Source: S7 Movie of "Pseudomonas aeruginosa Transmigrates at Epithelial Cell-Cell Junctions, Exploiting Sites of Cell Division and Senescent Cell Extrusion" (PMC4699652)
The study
The authors use live microscopy of cultured epithelial monolayers to study how the bacterium Pseudomonas aeruginosa interacts with an epithelial barrier, and the roles of its type 3 secretion system (which injects toxins into host cells), pili and flagellum.

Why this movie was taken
It looks at host focal contacts during infection. MDCK (dog kidney epithelial) cells were transiently transfected with vinculin-GFP, which labels focal contacts; not every cell in a transfected monolayer need express it, so unlabelled areas may also contain cells. They were infected with wild-type P. aeruginosa strain CHA expressing mCherry. The basal side of the cells was imaged by TIRF microscopy, 60X objective. Three panels: left, vinculin-GFP (grey); middle, bacteria (grey); right, merge (vinculin green, bacteria red). 15 frames; the printed clock runs from 00:00 to 02:20, read here as hours:minutes, so about 10 min per frame. The delay between adding bacteria and 00:00 is not stated. No scale bar.

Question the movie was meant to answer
Do the vinculin-GFP signal and the distribution of bacteria at the basal side change over time, and how are they related in time and position?

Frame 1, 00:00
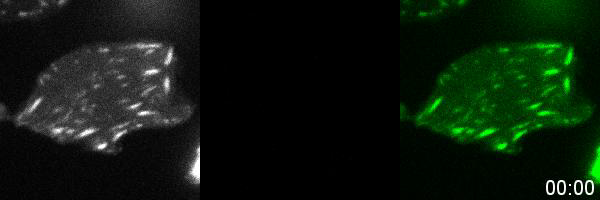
An MDCK monolayer is anchored to its substrate by focal contacts, where integrins grip the matrix and talin and vinculin couple them to contractile actin bundles. Vinculin is recruited and held there largely under tension, so vinculin-GFP reports both where the cell is attached and, indirectly, whether it is pulling. TIRF excites only the lowest 100–200 nm or so, which restricts the view to this basal face and to any bacteria that reach it. The experiment asks whether P. aeruginosa gets there, and whether adhesions change before, during or after its arrival. In other work, strain CHA injects ExoS and ExoT, toxins that inactivate Rho-family GTPases and could dismantle actin and its adhesions.

At 00:00 the central expressing cell is spread and well attached. Its largest, elongated contacts lie mostly near its margins and corners, where traction is typically highest, while smaller ones dot the interior over a faint haze, probably unbound cytoplasmic vinculin. Parts of other expressing cells appear at the field edges; unlabelled neighbours probably occupy the dark areas. No bacteria are detectable at the basal side, although they could already be on the apical surface, beyond TIRF's reach. Toxin injection may therefore have begun, but the adhesions show no obvious loss.

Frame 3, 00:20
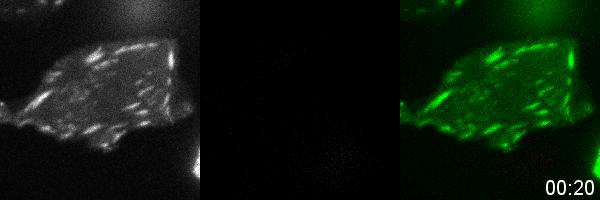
The cell is remodelling its adhesions rather than losing them. Along its upper margin, a small vinculin patch grows into a broad, elongated contact by 00:20, with a second one assembling beside it, and the contact at the left corner has lengthened inward. Such growth usually means that actomyosin is still pulling and recruiting vinculin, so this cell probably retains working Rho signalling and stress fibres. Meanwhile, a strong contact near the right margin weakens by 00:10 and is almost gone by 00:20, and many small interior contacts fade. The right-hand lobe dims as a line of thin contacts assembles across its base, yet its tip does not withdraw, so the cell is probably moving its anchorage behind a weakly attached protrusion.

No discrete bacteria are resolved basally; a barely detectable mCherry haze beside the cell is too faint to count as arrival. This turnover therefore precedes any visible basal bacteria. It could be ordinary adhesion renewal or an early response to apical bacteria, and without an uninfected control the movie cannot separate them.

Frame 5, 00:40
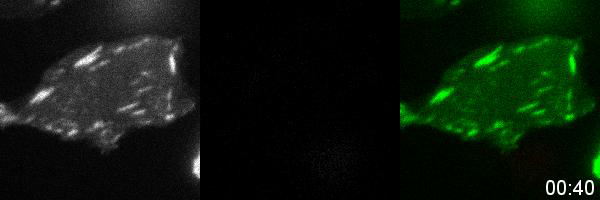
The cell is consolidating its grip into fewer, larger adhesions while smaller ones turn over. The big contact on the upper margin lengthens steadily toward the cell's left end, which suggests sustained actomyosin pull and continued vinculin recruitment. The left-corner contact stays bright but becomes shorter and thicker, losing its outer end, probably because the adhesion disassembles distally as that corner draws in. Beside it, the left-hand expressing neighbour brightens and broadens its lobe toward the corner, so the two cells may be exchanging ground in ordinary border movement. The row along the upper margin thins and breaks up, interior patches keep fading, and the lower lobe loses its bright tip contact by 00:30 yet remains spread. At the lower right corner, a compact contact strengthens by 00:40. The right-hand lobe keeps its reach without large contacts of its own, as a weakly anchored protrusion would.

No discrete bacteria appear basally. The faint mCherry haze beside the cell persists, perhaps from bacteria above the focal plane. Adhesion is being redistributed, with no general collapse.

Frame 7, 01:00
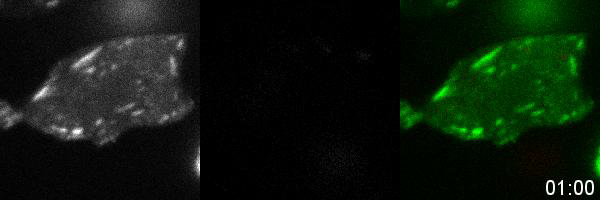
The cell is shifting its grip away from its right side and toward its left and lower-left margins. The long right-margin contact fades to roughly a third of its strength between 00:40 and 01:00, and the thin contact below it is gone by 00:50, so this side probably bears less tension. Over the same time contacts on the lower-left margin nearly double, a small new contact appears at the upper right corner, and the upper-margin contact stays strong as it narrows. A right-side interior contact strengthens by 00:50 and fades by 01:00. Summed over the cell, contact vinculin is about a fifth lower at 01:00, but the image is also softer then, so little of that can safely be called net loss. The left-hand neighbour keeps its broad lobe against the central cell.

A dim mCherry speck near the right margin at 00:50 becomes a diffuse patch just inside the right-margin contact by 01:00, with a fainter one below the upper margin. Neither resolves into rods, so they are probably bacteria above the basal plane whose light reaches the camera weakly, and they do not establish basal arrival. Contacts weaken near the patch, but also far from it. Local injection from above and ordinary turnover both remain possible, and the cell stays spread and still assembles adhesions.

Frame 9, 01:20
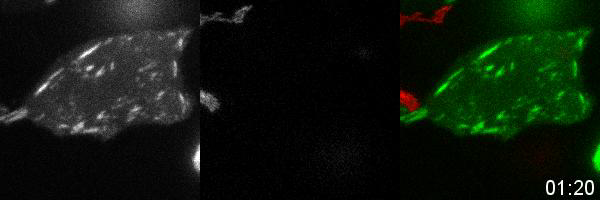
Bacteria have now clearly reached the basal side. Between 01:10 and 01:20, two dense mCherry groups appear at the left of the field: a branching string along the border between the upper-left expressing neighbour and an unlabelled cell, and a compact patch beside the left-hand expressing neighbour. Their cohesion and position suggest bacteria advancing together along cell borders, perhaps by pilus-driven twitching, though the entry route is unseen. Over the same step, the left-hand neighbour's broad lobe narrows to a band of parallel contacts, and the patch abuts its vacated side; the upper-left neighbour's few remaining contacts also dim beside the string, continuing an earlier decline. Retraction could have opened space for bacteria, or their toxins could have driven it; 10 min sampling cannot order the two.

The central cell, touched by the bacteria only where its left tip meets the neighbour, keeps its grip: thin contacts extend along its left margin, interior contacts stand out, and its total contact vinculin is essentially unchanged from 01:10 to 01:20. The long right-margin contact stays weak, but other contacts on the right recover. The mCherry patch inside its footprint spreads at 01:10 and dims again by 01:20 without becoming rods, so it is probably bacteria above the basal plane.

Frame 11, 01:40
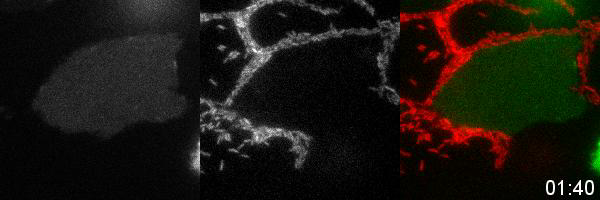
The central cell loses nearly all its focal contacts within 20 min as bacteria spread basally along the cell borders. Most of the collapse falls between 01:20 and 01:30: contact vinculin drops by about three-quarters, by more than 90% in the left third but only some 40% on the right. The mCherry network then touches about two-fifths of the cell's edge, mainly along its upper-left margin. By 01:40 it lines most of the edge, and only a faint right-margin trace of vinculin remains. Loss thus runs across the cell from the side bacteria reach first, though 10 min sampling cannot show which comes first at any one site.

The match is regional, not contact by contact. At 01:30 interior and lower-left contacts have vanished with no bacteria beside most of them, while two shortened contacts survive right beside the dense border column. A signal spreading through the cell is therefore likely, probably injected ExoS/ExoT. In other work their GAP domains inactivate RhoA, Rac1 and Cdc42 [PMC6145893], and ExoT also disrupts focal adhesions by modifying Crk [PMC4447348]. Bacteria remain sharp, so defocus does not explain it. The left-hand neighbour's contacts and footprint also vanish by 01:30 as bacteria fill its place, so the response is not peculiar to one cell.

The central cell draws in its left tip and right-hand corners, yet its diffuse vinculin footprint stays: adhesions disassemble before any wholesale detachment. Individual bacteria now also appear within unlabelled neighbours' territories, presumably beneath loosened cells.

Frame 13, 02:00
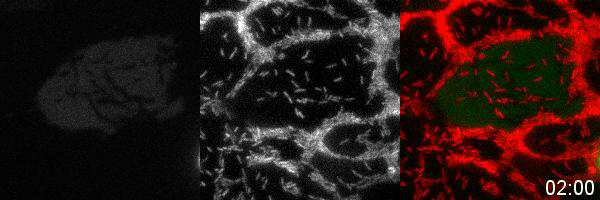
Bacteria now move from the cell borders to beneath the central cell, whose focal contacts had already gone. By 01:50 the mCherry network almost encloses it and outlines unlabelled neighbours, and the first rods lie inside its footprint, mostly near the right and lower-right margins. By 02:00 about two dozen are scattered across it, with fewest at the left end, while the border bands thicken.

Dark grooves appear in the diffuse vinculin-GFP, most of them at rods or rows of rods, where the signal is about a third lower. Bacteria wedged between the basal membrane and substrate probably lift cytoplasm out of the evanescent field. Some grooves are longer than one rod, suggesting trails or shared paths; intracellular bacteria would also exclude GFP, but would less readily explain these long grooves.

The order suggests that losing adhesions makes the underside passable, though it does not prove it. The remaining haze falls by about 40% between 01:40 and 02:00, after losing only some 15% in the first 80 min, so steady bleaching alone cannot explain it; membrane lifting or GFP leakage is more likely. The out-of-focus vinculin-GFP glow above the upper margin, probably an expressing cell lying above the basal plane, also collapses by 01:50 and is gone by 02:00, as if that cell leaked or came away. Most of the central footprint persists, so this cell has not wholly detached.

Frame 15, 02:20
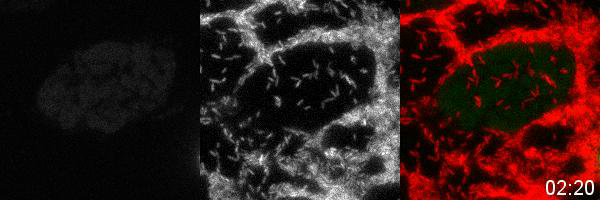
The loosened monolayer is giving up basal ground to bacteria. The central cell draws in its right-hand corners and its footprint becomes a smoother oval, while bacterial bands broaden, especially to its right and lower right. There, between 02:10 and 02:20, bacteria fill much of an unlabelled neighbour's territory, leaving a small clear remnant. Cell retraction or lifting probably opens this space, with bacterial motility and growth filling it.

Beneath the central cell, rods change positions and groupings between frames without becoming more numerous. They probably move there, but its underside stays far less crowded than the borders, so even without visible focal contacts it probably still lies close to the substrate. The vinculin-GFP grooves rearrange with them, dividing the footprint by 02:10 and blurring by 02:20. Most groove area still lies at rods. Where it does not, it overlaps places that rods held 10 min earlier two to three times more often than chance, so a passing bacterium probably leaves the membrane lifted for some minutes before it settles.

No contacts reassemble. The haze dims until 02:10 and then holds, so signal loss beneath this cell has slowed even as the border bands grow. Overall, border arrival accompanies adhesion loss, and spread underneath follows; the movie cannot show which toxin, if any, is responsible.

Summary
An MDCK cell holds its substrate through integrin-based focal contacts, which recruit vinculin under actomyosin tension. From 00:00 to 01:20, the central cell kept remodelling these contacts: it built large ones along its upper and left margins while losing much on the right, with little net loss beyond a brief dip at 01:00 in a softer image. Dense bacterial groups first appeared basally between 01:10 and 01:20, along neighbours' borders. By 01:30 bacteria lined about two-fifths of its edge and contact vinculin had fallen by three-quarters, most at the left and least at the right. By 01:40 bacteria lined most of its border and almost all contacts were gone, although diffuse vinculin still marked a broad footprint. From 01:50 rods appeared beneath the cell, and about two dozen were there by 02:00. By 02:20 border bands had thickened, bacteria had filled much of the neighbouring ground, and the cell had become a smoother oval with a dimmer footprint. A likely mechanism, based on other work, is that injected ExoS/ExoT inactivates Rho GTPases [PMC6145893] and that ExoT also disrupts adhesions through Crk [PMC4447348].

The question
Both signals change, and they are linked in time and position. Focal contacts persist at 00:00, 00:40 and 01:20, then nearly vanish by 01:40 as bacteria line the cell's borders. At 01:30 loss is greatest at the end bacteria reached first, and spread beneath the cell follows from 01:50. The left-hand expressing neighbour loses its contacts by 01:30 as bacteria fill its place. The movie answers clearly that distributions change and that contact loss accompanies border arrival. It answers only partly how they are related: the match is regional, since some contacts vanish without adjacent bacteria while two survive beside a dense column, and 10 min sampling blurs the order. Only one cell is followed whole. The companion Lifeact movie shows a similar order, with actin fibres fading from the side bacteria reach first and nearly gone when the first rods appear beneath the cell. Without uninfected or toxin-mutant controls, cause and responsible toxin remain unproven.

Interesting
1. Contacts far from visible basal bacteria also disappear, many already by 01:30. A toxin or tension-loss signal may spread through the cell, though unseen apical bacteria could inject it too. Confidence is moderate. Test with ExoS/ExoT catalytic mutants, a Rho activity sensor and 1 min imaging including the apical side.

2. Basal bacteria go from a few groups at 01:20 to a border network by 01:40, covering about twelve times the area, too fast for division alone. Movement along borders is likely, as the companion tracking movie shows bacteria following such paths; further entry through junctions may add to it. Test by tracking pilus and flagellar mutants at seconds resolution in three dimensions.

3. Diffuse vinculin outlasts the contacts, then becomes grooved and dims much faster from 01:20 to 02:10 than before, so bleaching alone is unlikely. Grooves mark rods and, in part, where rods lay 10 min earlier, as if bacteria lift the membrane and leave short-lived trails. The glow above the upper margin vanishes by 02:00 and the bright neighbour at the lower right edge fades almost away by 02:20, suggesting leakage, lysis or detachment. Confidence is low to moderate. Test with a membrane marker, a permeability dye and uninfected bleaching controls.

